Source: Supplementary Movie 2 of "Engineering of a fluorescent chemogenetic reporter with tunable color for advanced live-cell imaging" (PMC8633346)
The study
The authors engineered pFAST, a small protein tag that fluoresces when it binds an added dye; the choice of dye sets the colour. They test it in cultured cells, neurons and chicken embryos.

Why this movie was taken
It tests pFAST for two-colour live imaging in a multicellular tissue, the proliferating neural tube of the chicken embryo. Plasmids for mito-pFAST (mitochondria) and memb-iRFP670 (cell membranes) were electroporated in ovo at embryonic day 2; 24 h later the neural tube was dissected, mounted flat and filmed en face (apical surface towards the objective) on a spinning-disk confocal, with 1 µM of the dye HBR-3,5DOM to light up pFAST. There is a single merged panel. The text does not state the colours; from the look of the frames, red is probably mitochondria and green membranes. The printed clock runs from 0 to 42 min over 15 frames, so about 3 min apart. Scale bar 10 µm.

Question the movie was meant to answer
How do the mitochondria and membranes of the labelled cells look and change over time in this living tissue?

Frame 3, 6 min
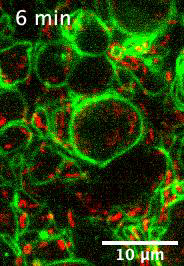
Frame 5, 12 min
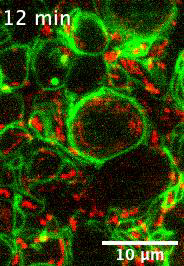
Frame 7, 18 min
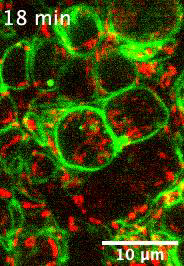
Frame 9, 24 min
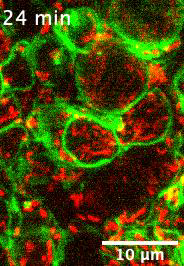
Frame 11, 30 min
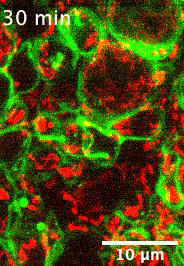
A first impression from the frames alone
Membrane-labelled puncta appear around cytokinesis and are seen only in the left daughter. Frames: at 15 min a short membrane-bright streak lies under one side of the elongating cell. At 18 min small membrane spots sit among the left daughter's mitochondria, and one remains at 21 min. None is evident in the right daughter in this plane, and the 12 min frame shows none clearly. Knowledge: in other neural and sensory progenitors, fate-related endosomes can be shared unequally at division. Inference: these may be endosomes, or a mother cell's internalised ciliary membrane, going to one sister. The notes do not mention them. The weakness is that one plane holds few spots.

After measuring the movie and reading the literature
Membrane dots seen in a dividing cell
In one dividing cell of the chick neural tube a few small membrane-labelled dots really do appear, mostly in one of the two new cells, but the sister has a weaker one, two other dividing cells carry similar dots before they divide, and one optical slice cannot show that they were shared unequally.

Neural progenitors of the chick neural tube round up at the apical surface and divide there. The first reader saw membrane-labelled dots around one division, only in the left daughter, and suggested endosomes or a ciliary remnant going to one sister. The deciding test, a whole-volume count in both sisters with organelle and fate markers, cannot be run on this single-plane movie.

The dots are real. At 15 min the elongating mother holds one at 12.5 sd above the cell interior. At 18 min the left daughter holds two, at 15.4 and 13.0 sd; at 21 min one of 14.4 sd remains plus one beside the cleavage that may be a fold. Noise reaches 3-5 sd and none of 62 bright mitochondrial maxima reaches 4 sd in green.

'Only in the left daughter' does not hold. At 18 min the right sister has a dot of 7.0 sd, well inside the cell. At 21 min it has none above noise, and at 24 min the left has none. The left daughter's membrane is also brighter in this slice.

Nor are the dots special to cytokinesis. A second mitotic cell in the same movie shows dots of 8-19 sd in five of six measured frames before it divides, at opposite sides of the cell at 27 and 36 min. In Movie 4, the only other movie with labelled membranes in dividing progenitors, the tracked cell has interior dots in nine of nine frames before anaphase.

That Movie 4 cell goes against a purely even scatter: 19 detections lie right of the chromosome plate and 2 left, and the right daughter then has a dot. These are repeat sightings of perhaps one or two objects, on the side with the thicker, brighter membrane. The dot is over 4 um from the centrosome at 32-34 min, which argues against a ciliary remnant fixed to the pole.

Of three measured cells, then, all have dots, one is clearly one-sided before division, and one is two-sided. The likeliest account is ordinary vesicles, few in number and sampled by one slice: two or three sorted at random all land in one sister in half or a quarter of divisions. What is seen is dots, timing and side; their nature, cause and any link to fate are untested.

The paper does not mention them, though Fig. 5h displays them. The authors took stacks with 1 um steps, so counts may be possible from existing data. Unequal endosome or lysosome inheritance is established in zebrafish and human neural progenitors. I score it low.

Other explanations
1. Genuine unequal inheritance of endosomes or lysosomes (0.20). For: 2 to 1 and 2 to 0; Movie 4 cell 19 to 2 right-sided detections over 9 frames, of which those at least 10 px inside the membrane crest are right in 6 frames (12-17) and left in 1; a spot is then seen in the right daughter at 34 min (6.4 sd). Against: right sister not empty in the main movie; second cell two-sided; one plane; no fate readout; in Movie 4 both sisters leave the plane soon after.
2. Internalised ciliary membrane riding one centrosome (0.06). For: in Movie 4 one spot picked by eye per frame lies 0.8-2.5 um from the right-hand pericentrin focus in 7 of 8 measurable frames; review reports ciliary remnants kept through mitosis. Against: the eighth frame (32 min) is 4.2 um away and the daughter's spot at 34 min is 4.3 um from the pole, near the cleavage side; several frames hold more than one spot; the main movie has no centrosome label.
3. Cortex or neighbour folds cut by the slice (0.08). For: the 10.8 sd spot at 21 min is 4 px from the cleavage side and red-positive; a membrane knob lies at the cleft; many second-cell and Movie 4 spots are within 10 px of the membrane crest. Against: the main left spots are 8-12 px (1.1-1.5 um) inside the outline.
4. Noise or bleed-through (0.01). Against: 12-15 sd against a 3-5 sd floor; 0 of 62 red maxima reach 4 sd green.

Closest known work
Nearest: PMC11006876 (opened in passages), zebrafish spinal cord precursors: Sara endosomes are enriched 1.8-fold in one daughter in an asymmetric pool, symmetric in the rest. Same: vesicles in dividing spinal precursors. Differs: fish, specific marker, z-projections, thousands of tracked endosomes. Left as new here: only that a general membrane label shows a few interior spots in chick progenitors in mitosis, 3 cells.
PMC12663461 (opened in passages): zebrafish forebrain, Notch ligand endosomes go to the posterior daughter with Pcm1; specific cargo.
PMC8836802 (opened in passages): lysosomes unequally inherited in a subset of dividing human neural stem cells; culture and organoids.
PMC9174586 (review, opened in passages): ciliary membrane remnant kept through mitosis (citing Paridaen 2013, not opened); unequal Sara dispatch alone did not predict division symmetry.
PMC12706016 (opened in passages): same tissue, unequal mitochondria predict fate; endosomes only as a possible shared route.
PMC13475681 (not opened, search abstract): CD133 recycling endosomes unequal in neuroblastoma cells.

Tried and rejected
Automatic outlines leaked into background or cut out the left daughter's spots and missed the frame 6 spot; daughter counts from these were dropped for hand outlines, and a new automatic outline set at the membrane crest was used for the mother, the second cell and Movie 4. The a check test finds the visible left spots, so the near-noise result in the right daughter at 21 min is meaningful for that plane only. The eye-picked Movie 4 spot track (9 of 9 frames right) was replaced as evidence by the unselected count (19 to 2). The Movie 4 pole at 28 min was dropped because the red focus coincides with the blue spot. Late blue patches over one Movie 4 chromatin mass were not pursued: that channel fades (136 to 59) and the plane moves. The other Movie 4 mitotic cell at the right edge shows spots by eye but was not counted.

